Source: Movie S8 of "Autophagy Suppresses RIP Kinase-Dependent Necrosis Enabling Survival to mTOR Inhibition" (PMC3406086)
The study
The authors treat human renal cell carcinoma (RCC) lines with the mTOR inhibitor CCI-779 (temsirolimus), with chloroquine (CQ), which blocks lysosomal degradation of autophagy cargo, or with both, and examine how the cells respond.

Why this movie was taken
It is one of a set of 16 covering two RCC lines (RCC4 and A498), each with and without re-expressed VHL, under normal growth conditions, CQ, CCI-779 or both. This one shows RCC4 without VHL (the VHL-mutant line) with 40 µM CQ plus 40 µM CCI-779. Single panel, grey transmitted-light images from an inverted microscope in an environmental chamber; no fluorescent marker is described. Images were taken every 10 min for about 30 h; the printed clock (h:min:s) runs from 0:00:00 to 30:07:59. The text along the top appears to be stage coordinates. No scale is given, and the exact moment of drug addition relative to the first frame is not stated.

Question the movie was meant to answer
How do the number, shape and behaviour of VHL-lacking RCC4 cells change, if at all, over about 30 h with both drugs present, and when?

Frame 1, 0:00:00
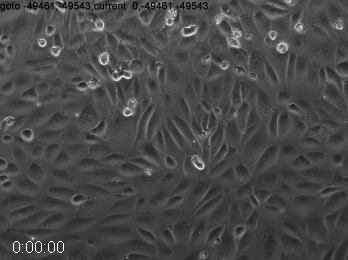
These RCC4 kidney cancer cells lack working VHL, the ubiquitin-ligase subunit that normally marks HIF-α for destruction, so HIF signalling is known to stay on even in normal oxygen. Like other adherent epithelial cells, they stay flat by gripping the substrate through integrins and actin, and round up to divide or when they die. mTORC1 drives protein synthesis and growth and restrains autophagy. CCI-779 should inhibit it and so favour autophagosome formation, while CQ accumulates in acidic lysosomes and blocks breakdown of what autophagosomes deliver. Together they could load cells with cargo they can neither digest nor recycle; the film tests whether these cells tolerate that.

At clock zero most of the population is still attached and spread. The cells form a nearly confluent sheet of spindle to polygonal bodies, packed side by side in locally aligned groups, with no widespread swelling or large vacuoles. A minority have rounded up and refract light strongly, mostly in the upper half of the field. Smooth round ones could be mitotic or detaching, which one frame cannot settle; knobbly, granular clusters are probably dying cells or their remains, and one pale, swollen sphere may have lost membrane integrity. Because drug timing is unknown, this loss may be ordinary turnover in a crowded culture or an early drug effect.

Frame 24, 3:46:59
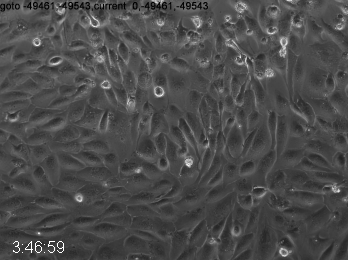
The RCC4 sheet is losing cells one at a time while most of the population keeps its grip: spindle and polygonal neighbours still cover the substrate, especially in the lower half, without widespread vacuolation. If both drugs are already acting, most cells are so far tolerating them.

The dying cells take different courses. The bright, elongated cell near the centre contracts to a compact body by about 1:47 and is lumpy by 2:47, whereas an oval cell in the lower left shrinks slowly, over nearly 4 h, to a small, still smooth ball. Both fit programmed death, but shape cannot say which kind: in other work this drug pair killed RCC cells by RIP-kinase-dependent necrosis, whereas CCI-779 with hydroxychloroquine killed melanoma cells by apoptosis (PMC3559441). The pale sphere instead swells into a ghost that drifts over the sheet and fades, supporting the earlier guess of membrane failure.

Beside that ghost, another cell rounds up by 2:27 and is still round at 3:47, with no division seen. It could be a slow mitosis or a cell losing adhesion. A large round cell at upper right likewise stays round for about 3 h, then gives way to lumpy fragments, so it probably died. The untreated companion culture also carries scattered bright bodies at this stage, so these losses could still be ordinary turnover.

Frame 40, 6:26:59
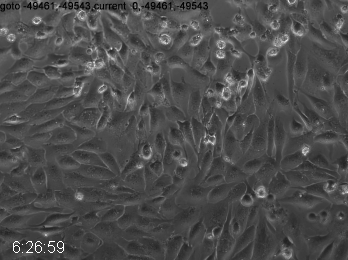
Cell death is now rising in the upper half of the RCC4 sheet, although cells still cover almost all of the substrate. Along a diagonal strip right of centre, a thin, stretched cell is replaced by knobbly, refractile bodies by 4:18, and neighbours round up and bleb through about 5:40. These bodies persist as a loose cluster edged by thin strands of cells still holding on. Clearly bare space has not grown: smooth areas stay near 1–2% of the field, no more than at the start. Contraction of the cortex with failing adhesion, as in programmed death, would explain the bodies. Debris drifting in could add to the cluster.

The round cell beside the ghost becomes two-lobed at about 5:09, then loses its bright round outline by about 6 h and looks spread again. This favours slow mitosis and re-spreading over death, although two daughters cannot be traced. If so, the treatment has not yet stopped every cell from dividing.

At the right, a flat cell pulls in and becomes a small bright ball within about 20 min, by 5:29, and two lower-right cells round up. The rest of the lower sheet remains mostly spread and without widespread vacuoles. The untreated companion sheet also carries bright bodies at this time, so the rise hints at drug toxicity but does not yet prove it.

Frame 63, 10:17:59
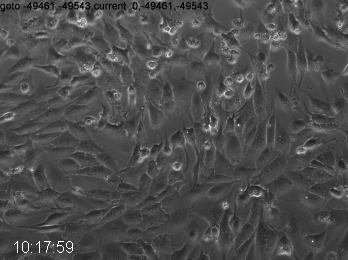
Cell loss is spreading from the upper half into the centre of the RCC4 sheet, where neighbours now lose contact as well as individual cells dying. An oval, refractile cell just below centre breaks into a knobbly cluster by 7:37 and leaves a ragged remnant, again suggesting programmed death. Above it, cells draw into narrow, dark-edged bodies, and from about 8:57 a smooth gap widens between the upper and lower groups, crossed by fine strands. These are probably retraction fibres, left where cell bodies pull back faster than their adhesions release. Part of the gap may still be covered by very thin lamellae.

At the left, a flat polygonal cell collapses to a small bright ball in about 20–30 min, by 7:37, and stays a ball until it turns into a dimmer, dark-centred sphere at about 10:08. Such fast shrinkage followed by swelling fits death with late membrane failure better than mitotic delay. At lower left, another flat cell contracts by 7:07 and is blebbed by about 7:27, so the lower sheet is not spared.

Most lower cells stay attached without widespread vacuoles. The slow, patchy decline would fit cumulative lysosomal and mTOR stress, but the cause remains unproven here.

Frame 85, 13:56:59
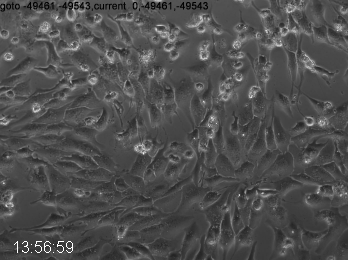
The RCC4 sheet keeps losing cells faster than survivors cover the space, and clearly bare ground now opens in both halves, rising from about 2% to about 5% of each. A contracted, dark-edged cell in the centre collapses into a knobbly cluster by 10:57. At the gap's lower left edge, an older corpse is joined by a newly collapsed cell between 13:27 and 13:47. Higher up, a round cell present at 12:08 becomes a ragged cluster of blebs by about 13:08, again fitting programmed death. Several cells along the gap's lower edge lose their tapered shapes and become compact, so traction and adhesion are probably failing together. Healthy epithelial neighbours often spread into such gaps within hours; here the gaps persist.

In the lower sheet, cells at the far left draw back between 10:57 and 11:47 and leave one of the largest gaps, and a flat lower-right cell contracts by 11:27. Another cell rounds by 11:17 and shrinks to a small remnant by 13:57, with no daughters seen. At the right, two adjoining round bodies are separate cells, not a failed division: one rounds by 11:47, and its neighbour collapses and turns granular about half an hour later.

Most lower cells remain spread. Some flat central cells look granular, possibly from stored lysosomal cargo, but nothing here identifies the granules.

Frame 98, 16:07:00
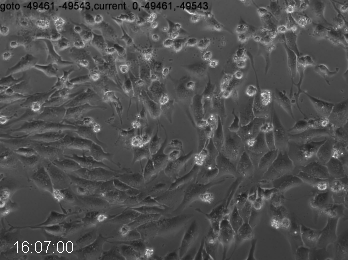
RCC4 cells are now dying at scattered sites throughout the lower sheet as well as the upper field, and bare ground reaches about 7–8% of each half. A lower-central cell contracts by 14:27 and is a blebbed cluster by 16:07. Another at lower left is rounded by 14:17 and becomes knobbly, a third follows by about 15:17, and more clusters appear among spread neighbours by 15:47.

Each collapse is fast, but the cells are unsynchronised. One dark-edged central cell goes from attached at 14:07 to a bright, broken cluster at 14:17, within a single 10-min step, and then persists as a compact remnant. This fits a programmed death triggered when each cell passes its own stress threshold. mTOR inhibition could starve the cell of new protein while CQ blocks recycling of old protein; that combination would lower the reserve of every cell, though the film cannot show it.

Right of centre, a cell already contracted and knobbly at 13:57 settles into a smooth round body by 14:37 and stays so to 16:07, so this one is a corpse rather than a mitosis. No clear daughter pairs appear elsewhere. Survivors remain elongated, especially at the left, but do not close the gaps.

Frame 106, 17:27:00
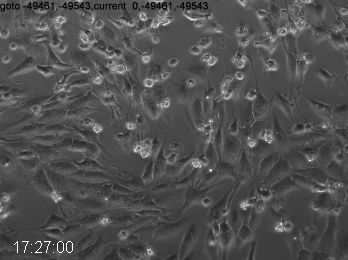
Death continues among the RCC4 cells, and dead ones now come loose, so the bright bodies no longer mark exactly where each cell died. Much of the chain of round bodies in the upper gap leaves between 17:07 and 17:27. A blebbed body right of centre floats upward step by step from about 16:37 and lodges near the upper cells by 17:17, exposing a flat cell with a clear border where it lay. Failing adhesion would release such corpses, so their number understates cumulative loss.

The round body beside it stays in place without dividing, blebbing anew or re-spreading, as expected of a corpse that remains stuck. A contracted cell at lower right becomes a bright cluster by 17:17, and a collapsing neighbour enlarges the cluster left of centre between 16:17 and 16:27. The blebbed lower-central cell condenses to a small round remnant by 16:27, fitting a late stage of death.

The left and lower-central cells remain elongated and attached. No division is evident and the gaps stay open, so neither proliferation nor migration is compensating.

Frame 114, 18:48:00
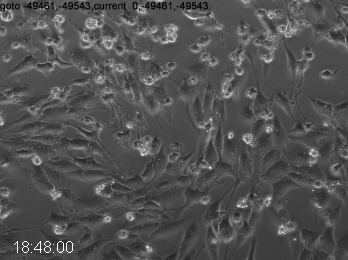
Death among the RCC4 cells is now quick in each cell and widely scattered across the field. Right of centre, a flat cell bordering the gap darkens and draws in by about 18:08, still tethered by a bright strand, then joins an older corpse as a knobbly cluster by 18:28. Its tapered neighbour holds its shape at 18:17, then is a tiny bright ball by 18:28. Cortical contraction, adhesion loss and blebbing in that order fit programmed death, and the space they leave stays open. Neighbouring deaths close in time could reflect lost mutual support, or just shared local stress.

The lower-left sheet is eroding too: cells round or fragment by about 17:57, and others follow between 18:17 and 18:48. A cell at the right contracts into a bright cluster by about 18:17.

Many left and lower cells remain elongated without large vacuoles, so these deaths are not preceded by obvious vacuolar swelling. No division or gap closure is evident. Companion cultures of the same line given either drug alone still cover their substrate at this time, which points to the combination; how it kills cannot be read here.

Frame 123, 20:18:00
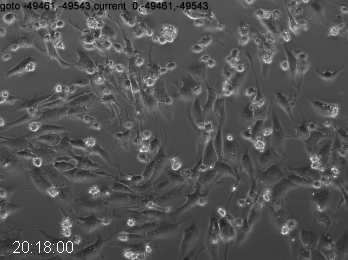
Death is now thinning the right-hand sheet, where RCC4 cells had stayed flat and joined. One flat cell there is still spread at 19:18 but by 19:28 has recoiled onto a neighbouring corpse, making one large knobbly cluster and leaving smooth, bare space where it was attached. The cluster then shifts and loosens into separate lobes, as blebbing dead cells do when they break up. Nearer the centre, a second blebbed body appears beside an existing corpse by 19:18, and the neighbouring cells narrow and separate. Loss of a spread cell probably removes junctions and tension that held its neighbours flat, though shared drug stress could do the same.

Other cells collapse at the lower edge by about 19:48, at the left by 18:58, and left of centre by 19:18. Bright bodies perched on still-tapered cells may be drifting corpses, not local blebbing.

One isolated upper-right cell goes from a compact body at 18:48 to two long arms by about 19:08, which lengthen through 20:18, so some survivors still remodel actin and adhesions. Still, no clear division occurs and gaps widen; survivors are not replacing the losses.

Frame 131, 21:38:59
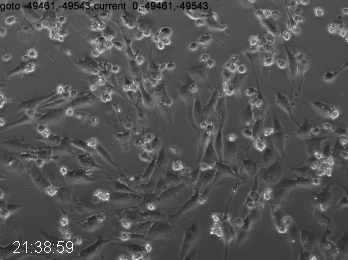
Abrupt collapse is now running through the upper-left RCC4 sheet, with several attached cells lost in little over an hour. One cell there, already drawn into long, branching arms at 20:18, keeps that shape until about 20:49, then snaps into a knobbly ball by 20:57, leaving a thin remnant strand. A flat, elongated neighbour narrows by 20:49 and is rounded by 20:57. Another contracts at 21:07 and is a small bright ball by 21:18. Higher up, a long curved cell lets go between 21:28 and 21:39 and leaves only a short, thin strand. Slow retraction followed by abrupt rounding suggests that actomyosin tension finally exceeds weakening adhesions; whether caspases or a necrotic programme weaken them is not shown.

At the right, the corpse cluster enlarges by 21:28, and a contracted cell near the lower edge breaks into blebs by 20:57. One lobe of an old upper cluster becomes a smooth, dark-centred sphere, perhaps late membrane failure of an uncleared corpse.

The isolated upper-right cell loses one arm by about 21:18 and compacts into a teardrop, so its arms are not held stably. Spread survivors remain, mostly lower in the field, but no division or gap closure is evident.

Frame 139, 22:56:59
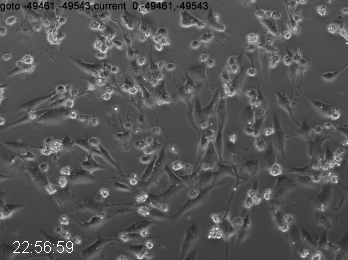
Collapse now runs through the lower-left and lower-central RCC4 sheet, where spread cells had lasted longer than in the upper field. At the left, a flat cell rounds by 21:47 and blebs by 22:07, and a neighbour joins it, leaving one large knobbly cluster. Nearer the centre, a granular cell at the tip of a spindle-shaped neighbour is blebbing at 21:47 and is a compact ball by 22:17.

A long flat cell in the lower sheet still looks spread at 22:48, yet by 22:57 only a blebbed cluster and open space remain. So cells can look attached until minutes before collapse, consistent with a switch-like step after slow stress, such as abrupt activation of caspases or of a necrotic programme. One of two corpses beside it vanishes in the same step, perhaps dislodged.

Right of centre, more cells cluster by 22:17, and another, flat at 22:37, is contracting by 22:47 and round and bright by 22:57. A broad, flat lower-central cell stays spread from 22:07, so adhesion is not failing everywhere, but no division is evident and gaps widen.

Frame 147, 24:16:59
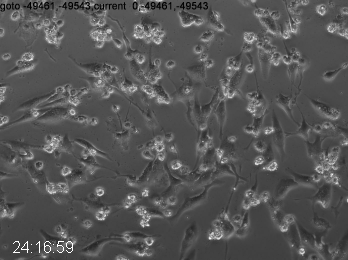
The RCC4 cells keep collapsing one by one, mostly in the lower-left and central sheet. At the left, a long tapered cell still attached at 23:07 is a blebbed ball by 23:27, while the spindle cell beside it keeps its shape, so contact with a dying neighbour does not force immediate death. Nearer the centre, a small spindle still spread at 23:48 has gone by 24:08, with knobbly bodies in its place. At lower left, a contracted cell becomes a cluster by 24:17. This again fits an abrupt step in a death programme, reached at different times in each cell.

Right of centre, the bright round cell from 22:57 blebs by 23:07, favouring death over division. A long central strap cell shortens after 23:48, probably losing its far adhesions.

At the left, a loose corpse drifts against another, so some clusters grow by collection rather than new death. Broad flat and spindle survivors persist, but no division is evident and the gaps stay open.

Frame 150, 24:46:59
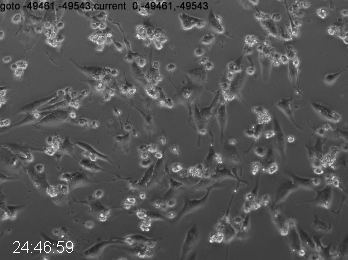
Collapse has moved into the cells that bridged the gaps, so the surviving RCC4 groups are becoming isolated. A central cell linking the upper and lower groups is still stretched at 24:27. By 24:38 it has let go and is a bright, knobbly ball above the lower sheet, leaving fine strands where its ends were anchored. By 24:47 the ball appears to have settled against the flat cells below and become a looser, granular mass, as expected if blebbing continues after detachment. A slender neighbour stays attached, so its own grip did not depend on that bridge.

At the right, a star-shaped cell with several long arms is gone by 24:27, apparently reduced to a small bright ball. In the same step, the tapered cell at upper left and a flat cell right of centre become blebbed clusters. Such synchrony at separate sites is probably chance among many stressed cells.

The left spindle bundle and broad lower-central cells hold on, but no division or gap closure is evident.

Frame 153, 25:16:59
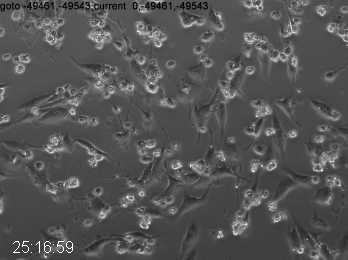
Collapse continues to strip the lower RCC4 sheet, several cells going within half an hour. At lower right, a flat cell still attached at 24:47 is reduced to two bright, blebbed bodies by 24:57. Left of it, a broad granular cell tethered upward by a long arm holds until 24:57, then is a knobbly cluster by 25:07. Its arm remains as a thin, beaded strand joined to the flat cells above, so the cell body probably contracted faster than its distant adhesions or junctions released. The older corpse at its lower end is left behind as a small bright body, and by 25:17 the new cluster has shifted against a neighbouring slender cell.

The same step reaches the left-hand cells by 24:57 and 25:17, and an attached upper-right cell between 25:07 and 25:17. This again fits a death programme timed cell by cell, though neither caspases nor RIP kinases are measured.

The central granular mass draws tighter rather than loosening further. The left spindle bundle and some broad lower-central cells still grip, but no division or gap closure is evident.

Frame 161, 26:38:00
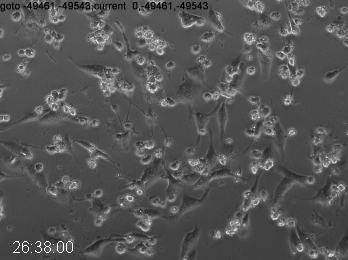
Death has now reached the left spindle bundle, which had held out longest among the RCC4 cells. Its upper members stay stretched and parallel until about 26:18 and begin to thicken at 26:27; by 26:38 they have been replaced by knobbly clusters, while the lower spindles still grip. At the right, a tapered, armed cell narrows slowly from about 26:08, then becomes a small bright cluster near its upper end between 26:27 and 26:38. Gradual traction loss ending in abrupt collapse again fits a programmed death.

A flat elongated cell further right collapses toward one end: spread at 25:27, it is gone by 25:37, and in the same step a blebbed body appears just beyond its inner tip. By 25:47 that body has lodged on the neighbouring cluster. The cell probably released its far end and recoiled along its last tether, so a corpse can end up well away from where its cell had spread.

In the cluster near the armed cell, a smooth, dark-centred sphere appears by 25:58, perhaps a corpse swelling as its membrane fails. A broad granular central cell becomes clearer by 25:47, because a corpse lying on it leaves; it had stayed flat underneath. Other flat survivors persist, but no division or gap closure is evident.

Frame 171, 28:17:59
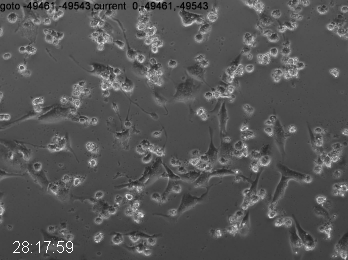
Collapse is still taking the last RCC4 cells that join groups, while some direct neighbours hold on. The three-armed central cell beneath the broad flat cells stays stretched until 27:57, and by 28:08 it is a small blebbed body near its former top, leaving a stub of one arm. The slender spindle it touched keeps its shape, so losing that junction and its tension did not make it let go.

Elsewhere the same abrupt step strikes at different times. The left spindle carrying a corpse becomes a ball by 27:28; paired with that corpse, it could pass for a division. Part of the bottom strap and flat cells at upper and lower right round up by 27:49. The isolated right-hand cell thins by 27:57 and is a ball by 28:08. A flat bottom-edge cell is gone by 26:48 without a clear corpse; it may have detached, or recoiled past the edge of the view.

At the right, two spread cells meeting in a Y and several broad cells hold on without widespread vacuoles, perhaps with higher death thresholds. No division or gap closure is evident.

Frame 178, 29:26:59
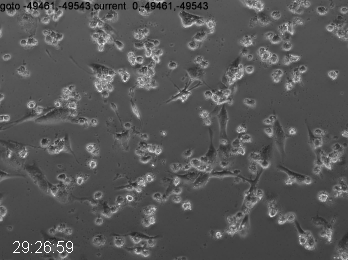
Even the broad, flat RCC4 survivors are now collapsing, so their long attachment marked later death, not lasting resistance. The broad granular cell in the upper centre shows the sequence: its margin is scalloped between a few anchored points by 28:47, it narrows through 29:17, and by 29:27 it is a small bright body on radiating arms. Concave edges between fixed points suggest actomyosin tension pulling the membrane in while the last adhesions hold. The arms are probably cell processes still under tension, or retraction fibres. The flat neighbour above stays attached.

Others go faster. The broad cell left of the lower-central strap becomes beaded remnants between 28:28 and 28:37. The triangular cell below is spread at 28:37 but a knobbly ball by 28:47. Paired cells at lower right cluster by 29:17.

At the right, one of the two cells that met in a Y has collapsed to bright bodies by 28:28, while the other stays spread as a bar. Some spindles still grip, but no division or gap closure is evident.

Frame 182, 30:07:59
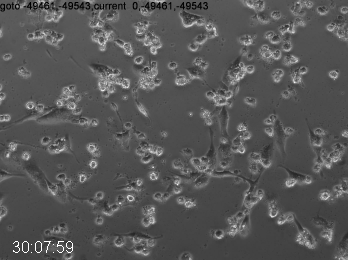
The last collapse here completes the detachment of the broad upper-central RCC4 cell. Its small body and radiating arms are intact at 29:27. By 29:38 the arms have gone and a knobbly ball sits against the flat neighbour above, where it remains. Since the arms left with the body, they were probably still part of the tensed cell. Its last adhesions seem to have failed together, letting it recoil along its link to the neighbour, which stays attached but tapers. At the far left, a flat cell collapses between 29:57 and 30:08, leaving bright bodies and a thin strand. Nearby corpse clusters mostly just shift and regroup.

By 30 h, a nearly confluent sheet has become scattered spindle and flat survivors among corpses, with about a third of the field clearly bare. Losses rose from about 4–6 h and gaps grew in both halves from about 10–11 h, each cell collapsing quickly, without clear compensating division or gap closure. The companion cultures of the same line separate this from turnover: untreated cells stay confluent, cells in CCI-779 alone still cover the substrate, and cells in CQ alone show modest gaps and more rounded cells only late, at about 26–30 h. So the two drugs together appear to cause most of the loss, by a death programme the film cannot identify.

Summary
RCC4 cells stay flat by balancing actomyosin tension against integrin adhesions and junctions. CCI-779 should inhibit mTORC1, cutting growth and favouring autophagy, while CQ should block lysosomal digestion, so cargo could build up unrecycled; neither effect is measured here. At 0:00 the sheet is nearly confluent, with a minority of round or fragmented cells, mostly in the upper half. Rounded and blebbed cells increase there from about 4–6 h, but clearly bare ground stays near 1–3% until about 10 h. It then grows in both halves together: about 5% at 14 h, 7–8% at 16 h, 13–18% at 21:39 and roughly a third at 30:08. Individual cells often narrow, then contract, round and bleb within 10–40 min, at different times. This fits a death programme triggered cell by cell. In other work CQ with CCI-779 killed RCC cells by RIP-kinase-dependent necrosis (PMC3559441); blebbing alone cannot separate that from apoptosis. One possible early division aside, neither proliferation nor migration visibly compensates.

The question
The movie answers the descriptive question clearly. Attached VHL-lacking RCC4 cells fall from a nearly confluent sheet (0:00) to scattered survivors among corpses (30:08). Shape shifts from packed polygons and spindles to thinner, isolated cells and blebbed bodies, and behaviour from mutual contact to retraction, rounding and detachment. The decline is gradual: early deaths at 4–6 h, gaps from 10–14 h, widespread loss by 21:39, isolated groups by 25:17. Numbers are only approximate, because corpses drift, clump and leave. The companion movies show that this is not ordinary turnover: the same line stays confluent untreated, still covers its substrate in CCI-779 alone, and in CQ alone shows modest gaps only at about 26–30 h. With VHL restored, both drugs together round up most cells sooner, by about 10 h, so lack of VHL is not needed for the killing; a single field of each, with unknown drug timing, cannot show that VHL sets the speed.

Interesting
1. Cells collapse abruptly and out of step, sometimes beside neighbours that survive for hours. This could reflect variable death thresholds, such as differing lysosomal load or levels of death-pathway proteins. I am confident of the asynchrony, less of the cause. Test: live caspase, membrane-integrity and lysosomal reporters, with caspase or RIP-kinase inhibition.

2. Round bodies can sit smooth and undivided for hours, looking like arrested mitoses, although at least two had contracted from spread or elongated cells within about 30 min. Some later turn into dark-centred spheres, which would fit late membrane failure. Most are therefore probably corpses, but chromosomes are unseen, so a minority could be arrested. Test: histone-H2B imaging with a membrane-impermeant dye.

3. Dying cells appear first in the upper half, where rounded cells were already commoner, yet bare ground opens in both halves at nearly the same time and survivors do not fill it. Local stress may set the order of death, and impaired spreading may keep the gaps open. The pattern is clear, but this is one field. Test: replicate fields at controlled density, plus scratch assays with each drug under death-pathway inhibitors.

